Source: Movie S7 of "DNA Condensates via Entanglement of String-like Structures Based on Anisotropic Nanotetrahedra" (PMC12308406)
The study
The authors join synthetic DNA tetrahedra (Tetra-motifs) with DNA linkers and test the physical properties of the resulting condensates. No cells are involved. Three preparations are compared: long-sticky-end linkers (L-linkers) without ligation, L-linkers with ligation, and L-linkers plus short-sticky-end linkers (S-linkers) with ligation.

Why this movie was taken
It belongs to a set used to count condensate particles in three parallel channels of an open PDMS microfluidic device. Diluted condensate (1 µL) is dropped on and drawn in by spontaneous capillary flow, typically about 5 mm/s, past traps designed for 10 µm particles. This file is probably the L-linker-only, non-ligated sample; the condition is not confirmed by a label. Imaging is by spinning-disk confocal with a 473 nm laser; condensates are presumably FAM-labelled and appear bright. Frame interval and the length of the white scale bar are not stated.

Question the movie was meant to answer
How do condensate particles of this preparation behave when they meet the traps, and how many pass or stay?

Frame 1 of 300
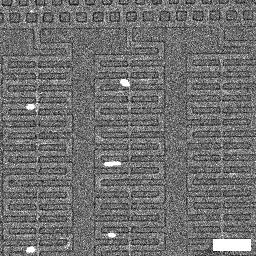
The particles here are cell-free condensates: networks of DNA tetrahedra joined by linkers whose sticky ends base-pair with the motifs. If this is the non-ligated L-linker sample, as is probable, only hybridization holds those junctions together. They could then break and re-form, letting a particle relax or deform under load, whereas ligation would make the joints covalent.

Capillary flow carries the condensates past a pillar array into three parallel serpentine channels, where narrow central gaps connect successive rows. In traps of this kind, flow through such a shortcut typically draws a particle into the gap; once plugged, the gap's resistance rises and later particles are diverted around the loop. The test is whether condensates lodge, squeeze through or pass by, which depends on their size, stiffness and adhesion.

Condensates have already entered: five bright bodies are visible, two in the first channel and three in the middle one, with none evident in the third. One in each occupied channel lies close to a central gap, but a single frame cannot distinguish capture from transit. Another is drawn out along its row, which could mean stretching, particles in line, or motion blur during exposure. Most gaps hold no bright particle, so most traps appear unoccupied.

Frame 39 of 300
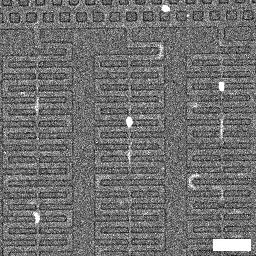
None of the bright condensates followed here stays trapped, but one probably breaks at a gap. A large condensate enters the third channel near frame 19 and jams in its first gap. A lobe left in the row behind thins and comes off by frame 26, and the main body then covers about an eighth less area than before entry, which fits fission, or separation of a loosely joined pair. Flow sweeps the small piece round the half-loop; the main body squeezes through, becomes oval and now sits in another gap.

The middle channel's large condensate stalls about eight frames in one gap, escapes, swings round the near-side bends and now sits narrowed in a second gap, having advanced about three rows and skipped the opposite half-loops. Hybridized junctions that can rearrange, or simply a soft network, could allow this; the movie cannot separate the two.

The first channel's condensate covers more rows in the same time. The drawn-out body noted earlier lined up with a gap, later curved round a bend, and left, so its shape followed its path. Faint streaks spanning successive gaps are probably smaller, faster condensates, with some dim fluorescent material also possible.

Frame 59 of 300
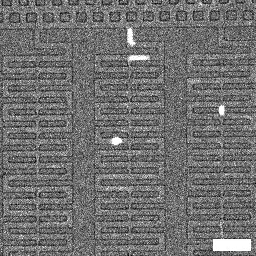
Still no condensate is caught for good: the large ones stall briefly in a gap, squeeze through, then ride the half-loop to the next gap. The middle channel's condensate holds its gap for about six frames. Meanwhile a faint, fast condensate runs straight down the gaps behind it, turns into the free half-loop beside the plugged gap at frames 42–44, and rejoins the central gaps below. This is the detour expected around an occupied trap. The large condensate then leaves its gap, rounds the bend on the same side as before and heads back to the centre. The third channel's did the same on its opposite side and now pauses in a gap. Both narrow and lengthen there while almost stationary, so that deformation is real, not blur, and in the loop they become ovals along the row. This fits a soft network, though not specifically junction rearrangement.

Two compact condensates from the pillars converged on the middle inlet. Their drawn-out forms now are probably mostly motion blur, since their length roughly matches the distance travelled per frame; my earlier reading of path-following stretch is therefore weakened. Inlet flow is undivided, whereas gaps share it downstream, probably explaining the slower loop travel. The first channel's bright condensate has left the view.

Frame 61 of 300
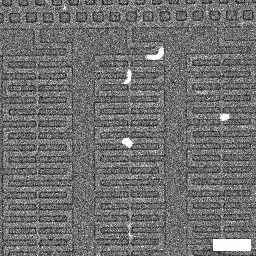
The condensates keep passing rather than lodging, and they differ in how easily they cross. In the middle channel, the leading newcomer crosses the first central gap and reaches the second with no visible stall, then its front turns into the next half-loop. The large condensate downstream earlier hung almost still in a gap. Because both share this channel, the contrast probably reflects the newcomer's smaller cross-section or lower wall friction, though softness could also differ. Its bent form is partly motion blur. The second newcomer rounds the first bend behind it.

The large condensate creeps back to the centre and begins to protrude into the next gap, changing shape while moving slowly. The third channel's condensate edges out of its gap, then widens into an oval in the row beyond. That quick recovery suggests the squeeze was largely reversible. An elastic network or a surface-tension-driven liquid could both do this, so it does not show that hybridized junctions rearranged.

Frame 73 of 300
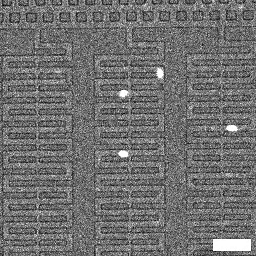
Reversible trapping continues. The large condensate in the middle channel plugs a gap and holds a narrow, nearly stationary form for about nine frames. Its front then swings into the next half-loop while a tail remains in the gap, and it is already an oval along the row. Near-stalling followed by release suggests that the driving pressure only slowly overcomes its resistance to deformation and wall friction.

The two newcomers take different routes. The leader went through two gaps in succession, then rounded a half-loop; the follower paused in the first gap and was carried into the loop beside the second. Returning loop flow probably sweeps an emerging condensate sideways past the next entrance, so routing need not reflect stiffness. The third channel's condensate likewise rounds its loop and nears another gap.

Now moving more slowly, the newcomers are compact ovals. The leader covers about a fifth less area than the large condensate and is narrower, while the follower is only slightly smaller. Ease of crossing follows that order: no stall for the leader, about two frames for the follower, nine for the large one. Size therefore remains a good explanation, although friction or softness could add to it.

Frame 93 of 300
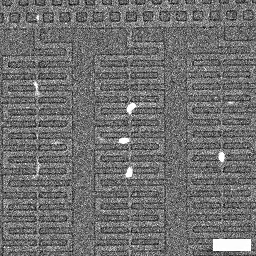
The condensates continue a cycle of squeeze and release, with no lasting capture. In the middle channel, the leading newcomer crosses two more gaps without a visible stall and rides a half-loop after each. The follower crosses one, rounds its loop and starts bending into the next. The large condensate finishes its loop, then narrows in a gap and barely advances. The third channel's condensate clears a gap, widens to an oval, rounds its loop and re-enters another gap.

Each keeps to one side because a gap bypasses the opposite half-loop and returns it to flow heading the same way. This supports routing set by flow, not stiffness.

Dimmer, narrower bodies now enter the first channel from the pillars and run straight down successive gaps. They are probably smaller condensates, with streaks mostly from motion blur. Their direct path suggests that a body small relative to the gap avoids both stalling and the loop, though a less obstructed, faster-flowing channel could contribute. Neither behaviour shows whether hybridized junctions rearrange.

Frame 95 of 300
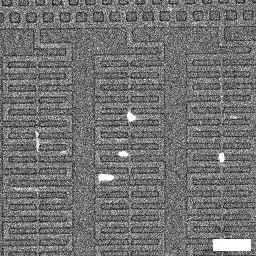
The middle channel's condensates go through squeeze, release and loop travel, and none is captured. The large condensate, which had barely advanced in its gap for about seven frames, slips free, broadens along the row and within two frames reaches the bend of the half-loop. Its earlier exits were several times slower. The wall beyond this row has no central gap, so the whole channel flow must go round the bend, which probably explains the speed. Its length there is about the distance moved per frame, so blur may exaggerate it. The leader bends through one gap and is an oval again in the next row, without a visible stall; the follower narrows in its gap and then bulges out toward its loop.

The third channel's condensate stays narrow and nearly still in a gap, probably held by wall friction and its resistance to deformation.

In the first channel, one dim body runs straight down successive gaps, but a fainter one rounds an ordinary half-loop. This corrects my earlier note: a small size does not guarantee the direct path. Flow position on leaving a gap probably matters too.

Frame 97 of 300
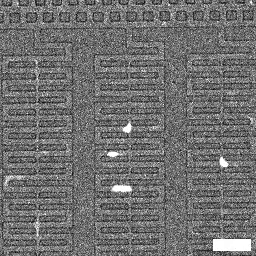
The condensates keep squeezing and releasing, and the follower in the middle channel shows that a bulge does not fix its route. It was bulging toward one half-loop, but was drawn straight into the next gap, narrowed there, and now bulges the opposite way. Suction into the open gap probably outcompeted the loop flow.

The large condensate bends around its half-loop and reaches the next gap's entrance, moving several times farther in the last frame than the leader, which creeps along its row as an oval. They share one channel, but the large one is rounding the wall that has no gap and so carries the whole flow, whereas an open gap beside the leader draws off most of it. This speed difference therefore probably says little about the condensates themselves. The large one's length roughly matches its step, so blur is likely.

The third channel's condensate barely moves, then leaves its gap and turns into its loop.

In the first channel, the dim body that ran down the gaps is forced round its own gapless wall, while a fainter one creeps along an ordinary half-loop. Only the second shows a route set by local flow. None is captured.

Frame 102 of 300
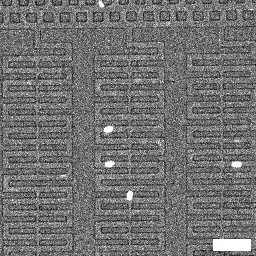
The large condensate in the middle channel seals into its next gap. Full flow round the gapless wall brings it to the entrance within one frame; it tapers in with its front narrowed, then hardly advances, so arrival is fast and passage slow. Once stalled it is compact and far shorter than before, supporting blur as the cause of its earlier length. With the gap blocked, most flow probably detours round the half-loop.

This time the follower's bulge did predict its path: it enters the half-loop and creeps along the row. The leader rounds its bend and heads back toward the centre, its long axis turning with the channel. The third channel's condensate also creeps along its row. All three stay oval at low speed, probably because they nearly fill the row.

In the first channel, one dim body completes the loop round the gapless wall, which it could not avoid, and then runs down successive gaps. A smaller one rounds an ordinary half-loop, so only this second route supports steering by local flow. A new bright condensate advances slowly between the pillars. None is permanently captured so far.

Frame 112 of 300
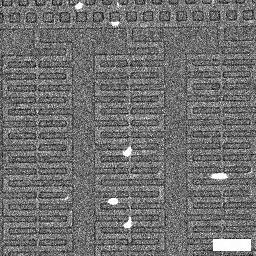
The middle channel's condensates meet, but they separate again. The large one holds its gap for about ten frames and begins to bulge into the next loop just before the leader, which has crossed the gap upstream and rushed round the gapless wall, comes in behind it. Their signals then join for about two frames, after which two bodies are distinct again. The large condensate, in front, creeps along its row, while the rear body, the leader, is drawn straight on and trails a thin tail through a gap farther down. Separation argues against lasting fusion or strong adhesion, but contact this brief cannot show whether linkers bridged them. Release had begun before contact, and ten frames is close to its earlier stalls of six to nine, so its own slow yielding explains the timing better than a push.

The follower rounds its loop and squeezes through a gap without a long stall. The third channel's condensate rounds its bend and accelerates toward the centre, so its added length is probably mostly blur. One new condensate clears the pillars and another enters them. None is permanently trapped.

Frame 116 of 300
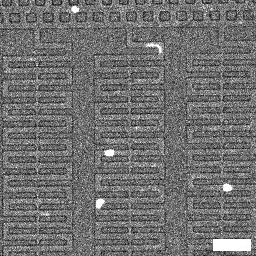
The condensates are routed row by row, and none is captured. In the middle channel, the lead condensate was bulging toward a half-loop but is drawn straight down successive gaps and out of view. Its bulge switches sides from row to row, as expected if each row's flow tugs it in alternating directions before suction into the next gap wins. Behind it, the follower clears its gap and recovers an oval form, and both it and the large condensate creep along their half-loops at similar speeds, probably because the open gaps carry most of the flow.

The third channel's condensate meets the wall that has no gap. It is swept past the centre and round the far side in about three frames, as expected where the whole flow must take the bend. Coming back it overshoots the next gap's mouth, then slows and becomes compact just beyond it, on its old side. The gapless wall therefore forced the change of side, and missing the gap restored it, so keeping to one side is not a fixed property of a condensate.

A newcomer, compact while leaving the pillars, accelerates into the middle inlet; its thin, bent form is probably mostly blur.

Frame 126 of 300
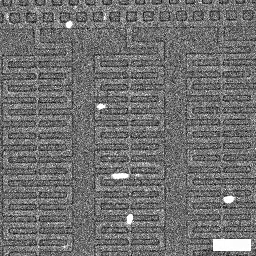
The condensates still deform, cross and recover, and none is captured. In the middle channel, the follower and the large condensate round their bends and reach separate gaps at nearly the same time. The follower tapers into its gap, clears it in about two frames and is already moving fast along the row of the gapless wall, probably lengthened by blur, while the large condensate narrows in its gap and hardly advances over the last frames. The large one had earlier stalled about seven frames in the very gap that the follower now crosses. A difference between the condensates, such as greater bulk, wall friction or stiffness, is therefore likelier than a difference between gaps.

The newcomer runs straight down about four gaps, narrowing as it goes, then turns into a half-loop and slows to a compact oval. This is probably because the gap beside it stays open and draws off most of the flow.

The third channel's condensate travels its whole half-loop and returns to the centre, confirming that it missed the previous gap. Another bright condensate slowly leaves the pillars, still roundish in the unconfined inlet.

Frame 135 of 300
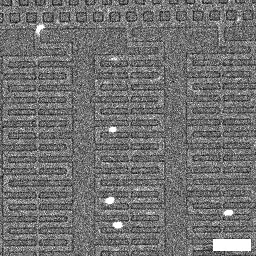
The condensates squeeze through their gaps and recover, and none is captured. In the middle channel, the large condensate holds its gap for about five more frames, then emerges at frame 132. The follower comes fast round the gapless wall and crosses the gap two positions upstream in about three frames, where the large one had stalled for ten. The newcomer creeps back to the centre and crosses in one or two, its tail briefly left narrow in the gap. All three then become compact ovals creeping along their half-loops.

Out of the gaps, the follower covers about a tenth less area than the large condensate, and the newcomer about two-fifths less. Crossing time falls in the same order, so size probably matters, but a tenth seems little for so large a change. Resistance may rise steeply once a body exceeds the gap: in capsules, diameter relative to the throat sets how far they must deform (PMC8032800). Wall friction and stiffness remain possible.

The third channel's condensate narrows in a gap, exits within about five frames and turns back to the same side. The condensate beyond the pillars drifts slowly along the inlet, then bends into the first channel, its front narrowing, probably drawn by converging flow.

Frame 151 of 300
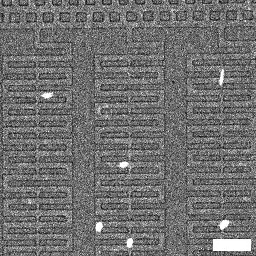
The condensates continue to squeeze through gaps and ride half-loops, and none is captured for good. In the middle channel, the follower and the large condensate lie side by side at frame 146, one leaving its gap and the other returning along the next row. A wall separates them and they soon part, so this was not contact or fusion. The large condensate then narrows in its gap and stays there from frame 148 to 151, while the follower had cleared its own gap within about three frames. That gap is the one that held the large condensate for about eight, so the contrast again belongs to the bodies rather than to the gap. The smaller newcomer again crosses quickly and completes another loop.

The third channel's condensate creeps outward, then travels faster on the return. Its half-loop has no side branch, so the change probably reflects a shifting flow split or weaker wall drag.

The first channel's arrival is streaked at entry but soon becomes a compact oval; it rounds one loop and starts a second on the same side. A new condensate leaves the pillars, enters the third channel and runs down successive gaps; its thin form is probably mostly blur.

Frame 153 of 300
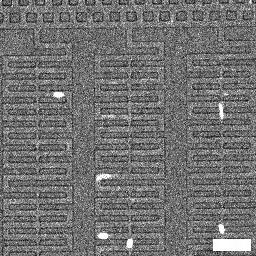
The condensates keep squeezing and releasing, and none is permanently captured. In the middle channel, the large condensate still plugs its gap, narrow and almost motionless. The follower rounds its bend and creeps toward it along the row just upstream, an oval that turns with the channel.

The newcomer bends through its gap within a frame and sweeps to the far end of the next row, several times faster than the follower. That row borders the wall without a central gap, so the whole flow has to go round the loop. This probably explains its speed and much of its length, as blur. The large condensate and the follower both sped up at this same wall, so row design, as well as particle properties, sets loop speed.

The third channel's older condensate narrows into a gap and hardly advances. Its smaller companion runs straight down successive gaps, wider in the middle between them and slim again in the next. That suggests rapid re-expansion, although blur limits this reading. The first channel's condensate creeps outward along its row.

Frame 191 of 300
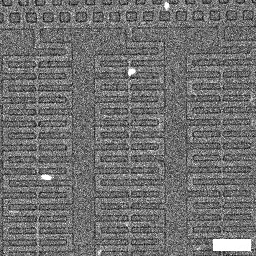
The traps delay the condensates without keeping them: the three bright ones followed in the middle channel and the two in the third have all moved beyond the lower edge of view. In the middle channel, the large condensate plugs its gap for about nine frames until the follower comes up behind it. Their signals join at frame 157; one frame later the follower has passed the occupied mouth into the opposite half-loop, while the large one bulges out below. That is the expected detour around an occupied trap, and a second brief contact without lasting fusion. The stall was no shorter than those without a neighbour, so a push is not needed to explain the release.

In the third channel, the companion slowed after its straight run and became a compact oval riding half-loops. Its thinness was therefore largely blur, but the oval covers only about two-thirds of the older condensate's area, so it is truly smaller. A dim body in the middle channel also takes successive half-loops, so faintness does not predict a direct path.

The first channel's condensate advances about seven rows, repeatedly rounding the same side and staying compact. New condensates arrive: one lies just beyond the middle channel's first gap, bulging sideways, and another is among the pillars. These crossings leave each body whole, unlike the early break-up at the third channel's first gap, and suggest a cohesive, deformable network without revealing junction rearrangement.

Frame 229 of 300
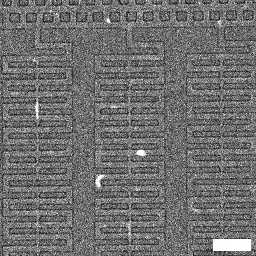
The condensates keep moving without lasting capture, and in the middle channel one overtakes another. The older condensate takes successive half-loops on the same side, advancing about seven rows as a compact oval and tapering only briefly toward a gap. A newcomer, which was compact near the pillars, runs straight down the central gaps at about one and a half rows per frame. It passes the older condensate's row near frames 226–227, and by now it lies two rows ahead, curved round the opposite bend. A condensate in a half-loop leaves the central gap open, so a follower can bypass it. That bend serves the row without a gap, so full channel flow probably keeps it fast and its shape is partly blur.

In the first channel, the oval passes the row lacking a gap and then loops on the other side before leaving view, so row layout can reset the side taken. A later arrival runs straight down its gaps as a thin streak. This again favours routing by flow and entry position, and leaves junction rearrangement untested. More condensates are leaving the pillars.

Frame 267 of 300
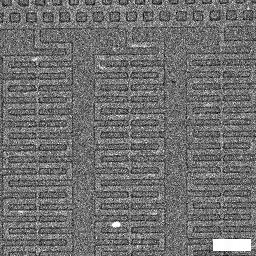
The condensates keep crossing without lasting capture, and the middle channel now gives clearer evidence that row layout sets the route. The older condensate had kept to half-loops on one side. It returns to the centre, crosses into the row lacking a gap, and covers that detour and the next gap within about six frames. It then creeps as a compact oval through half-loops on the opposite side, so full flow round the gapless row probably both speeds it and resets its side, as in the first channel.

A newcomer enters behind it at frame 247, thin along the central gaps, rounds the gapless wall and passes the oval at about frames 259–260. This second overtaking is possible because the looping condensate leaves the gaps open.

The first channel's streak becomes a compact oval once it slows in a half-loop, then leaves view. Much of its thinness was therefore probably blur rather than lasting stretch. Repeated recovery still fits a cohesive, soft network, without showing whether hybridized junctions rearrange.

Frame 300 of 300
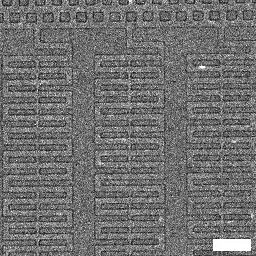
The traps end without visible lasting capture: the bright condensates clear the first and middle channels, and no bright condensate sits plugged in a gap at the end. The middle channel's older oval keeps to successive half-loops on one side, still compact, and leaves view just after frame 284.

Several smaller or dimmer condensates arrive through the pillars. One enters the middle channel near frame 279, runs down its central gaps, rounds the row that lacks a gap by frame 289 and is leaving view by frame 293. The first channel's arrival creeps round its first half-loop, then runs straight down the gaps, rounds its own gapless row and is gone after frame 287. Both curves are probably largely blur at full channel flow. Another condensate bends at the third channel's inlet, misses the first gap and becomes a compact oval; it rounds the bend of its first half-loop near frame 298 and is still returning to the centre at the end.

Overall, these condensates behave as deformable, mostly cohesive bodies that traps delay rather than hold. Only comparison with the ligated preparations could show whether hybridized junctions matter.

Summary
The condensates are cell-free networks of DNA tetrahedra, probably held together here by hybridized linkers alone. Capillary flow drives them through serpentine channels, where open gaps draw them in and narrow walls resist their passage. The large middle-channel condensate repeats one cycle: it narrows and stalls six to ten frames in each of seven gaps, escapes, regains an oval form and rides a half-loop (frames 15–157). The third channel's condensate stalls three to six frames per gap (38–155), and smaller ones cross in one to three. That third-channel condensate probably lost a lobe when it jammed in its first gap (22–26).

Routing depends on local flow. A plugged gap diverted a faint condensate (frames 42–44) and later the follower (157–158), while a looping condensate left its gaps open and was overtaken twice (226–227, 259–260). Each channel has one wall without a gap; all flow rounds its bend, so condensates speed up there and can change side.

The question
The movie answers most of it. The condensates deform, pause and pass; none followed was lastingly captured, and the longest single stall was about ten frames. About 17 bright condensates can be followed in the channels (five, nine and three); all but the last arrival leave by the lower edge. Faint bodies are not counted, and retention below the view cannot be excluded. The device can hold condensates: in the last movie of this set, bodies stay lodged in gaps to its end, one for all 299 frames. The movie between shows stalls up to about 17 frames. This contrast could reflect ligation or the S-linkers, but the file's condition is not labelled and particle sizes are not matched. Missing time and size scales leave transit speed, and size relative to the 10 µm design, unmeasured.

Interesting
1. In the same four middle-channel gaps, the large condensate stalls seven to ten frames, the follower, about a tenth smaller in area, one to three, and the leader, about a fifth smaller, one. I am confident that the difference lies in the condensates rather than the gaps, and less sure that size alone explains it; stiffness or wall adhesion could add. Driving size-matched condensates singly through one gap at controlled pressure, with and without wall passivation, would test this.

2. Two pairs of condensates apparently touch and separate within one to two frames (109–110, 157). Few sticky ends may be free, or bridging may need longer contact. Confidence is moderate, because merged signals do not prove contact. Holding two differently labelled condensates together for set times would test bridging and mixing.

3. Most condensates regain compact forms after repeated squeezing, yet one apparently shed a lobe at its first gap. Recovery could be elastic or driven by surface tension, and the lobe could have been a loosely joined second particle. Holding condensates deformed for different times, with faster imaging and photobleaching, in ligated and non-ligated samples could distinguish stored elasticity from junction rearrangement.

